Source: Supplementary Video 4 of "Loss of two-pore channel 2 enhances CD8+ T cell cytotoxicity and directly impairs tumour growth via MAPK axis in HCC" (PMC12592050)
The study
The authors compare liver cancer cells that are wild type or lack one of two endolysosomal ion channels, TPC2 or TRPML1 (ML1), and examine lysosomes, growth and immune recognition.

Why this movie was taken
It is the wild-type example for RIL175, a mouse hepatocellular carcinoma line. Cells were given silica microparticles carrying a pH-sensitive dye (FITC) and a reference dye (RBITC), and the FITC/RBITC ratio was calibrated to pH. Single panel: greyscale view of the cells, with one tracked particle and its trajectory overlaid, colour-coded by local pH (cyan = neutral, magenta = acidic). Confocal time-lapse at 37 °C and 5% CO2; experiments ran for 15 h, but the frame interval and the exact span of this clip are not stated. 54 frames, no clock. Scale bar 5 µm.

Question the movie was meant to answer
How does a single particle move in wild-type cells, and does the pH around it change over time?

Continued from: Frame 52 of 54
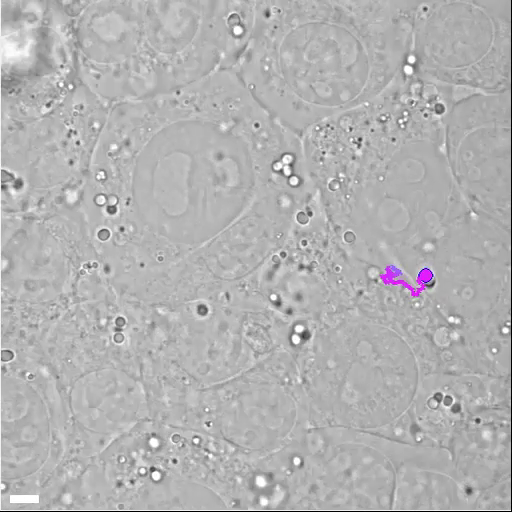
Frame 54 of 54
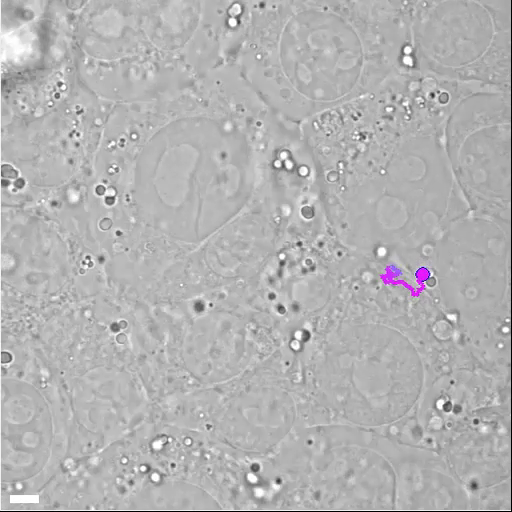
The particle's compartment ends the movie acidic and nearly stationary, with no clear FITC/RBITC shift. It moves about 0.6 µm, then pauses. Its touching neighbour stays put, so they can shift separately. It finishes roughly 5 µm from its start: most acidification came early, before most of that displacement. This fits proton pumping and leak settling into balance in a loosely confined compartment, although what TPC2 and TRPML1 contribute needs the knockouts.

The departed bright granule reverses, closing from about 15 to 8 µm from the particle, mostly in a final 5 µm step. This fits opposing kinesin and dynein activity, though flow or an identity swap could produce it, and it weakens the earlier reading of a single outward run.

The cleft in the largest nucleus reappears, joining the nuclear rim to the space between its nucleoli. Its return in the same place strengthens the case for envelope infolding, with focus probably causing the fading.

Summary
RIL175 cells carry the silica particle in a membrane compartment, probably endolysosomal, that V-ATPase acidifies while motors, tethers and cytoplasmic flow set its position. There is no clock, so times are frame numbers. At frame 1 the compartment read about halfway between neutral and acidic. It acidified quickly by about frame 3, more slowly to frame 16, and made a last clear shift at frames 23–24. It then stayed flat to frame 54, as expected if pumping balances leak. FITC could also hide further decline: for similar FITC/RBITC silica particles the calibration saturates below about pH 5.2 (PMC9052195), and the single particles in the RIL175 TPC2 and ML1 knockout clips end at nearly the same readout.

The compartment wandered within about 3 µm until frame 33, crept along the cell border to about frame 42, then turned, ending roughly 5 µm from its start. Some of this was shared cell drift. Its touching neighbours are silica particles too and acidify with it. Meanwhile a nearby cell went through mitosis: condensed chromosomes by frame 3, a radial chromosome fan by frames 10–12, anaphase and furrow at 15–16, a complete cleft by 17 and re-formed daughter nuclei by 20–24. A second cell left mitosis around frames 9–15. The compartment's pH was not visibly disturbed.

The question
The particle moves in a confined, irregular way with one slow relocation, and its surroundings become more acidic. Most acidification comes early, and essentially all of it by frame 24, before the main relocation in frames 33–42; compare frames 1, 3, 16, 24, 42 and 54. Acidification therefore did not need long-range transport here. The multi-particle clip of this field shows no fixed order: one particle ran 6 µm while still nearer neutral and acidified mostly afterwards (frames 8–14), while a pair acidified before its long move.

The movie answers clearly for this particle, but only partly for wild-type cells. It misses uptake and lacks a frame interval for speeds; the division, from visible anaphase to full cleft in about two frames, suggests frames at least several minutes apart. It cannot separate pumping from fusion, motors from flow, or a true plateau from the readout's limit. One particle per genotype cannot define TPC2 or TRPML1 roles.

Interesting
The largest nucleus develops a line between its nucleoli, absent before frame 17 and long in frame 54. It appears just after a dividing neighbour presses that rim inward (frame 16), so a mechanically raised envelope fold is plausible; early lobing is the alternative. Moderately sure it is real, since it recurs; less sure of the cause. Test: lamin B1 and DNA labels in z-stacks around many divisions.

The dividing cell's dense granule patch stays with one daughter (frames 16–24). Lysosomes are inherited unequally in human neural stem cells (PMC8836802), so daughters might differ in degradative capacity. Division is certain; granule identity is not. Test: LysoTracker and lipid-droplet dye through many divisions.

A granule of particle size approaches the tracked cluster (about frame 36), leaves (49–52) and partly returns (54). This suggests reversible contact and bidirectional transport, with the tracked compartment held by something other than size. Low to moderate confidence, because identity swaps are possible. Test: faster imaging with membrane and microtubule labels, then nocodazole or dynein inhibition.

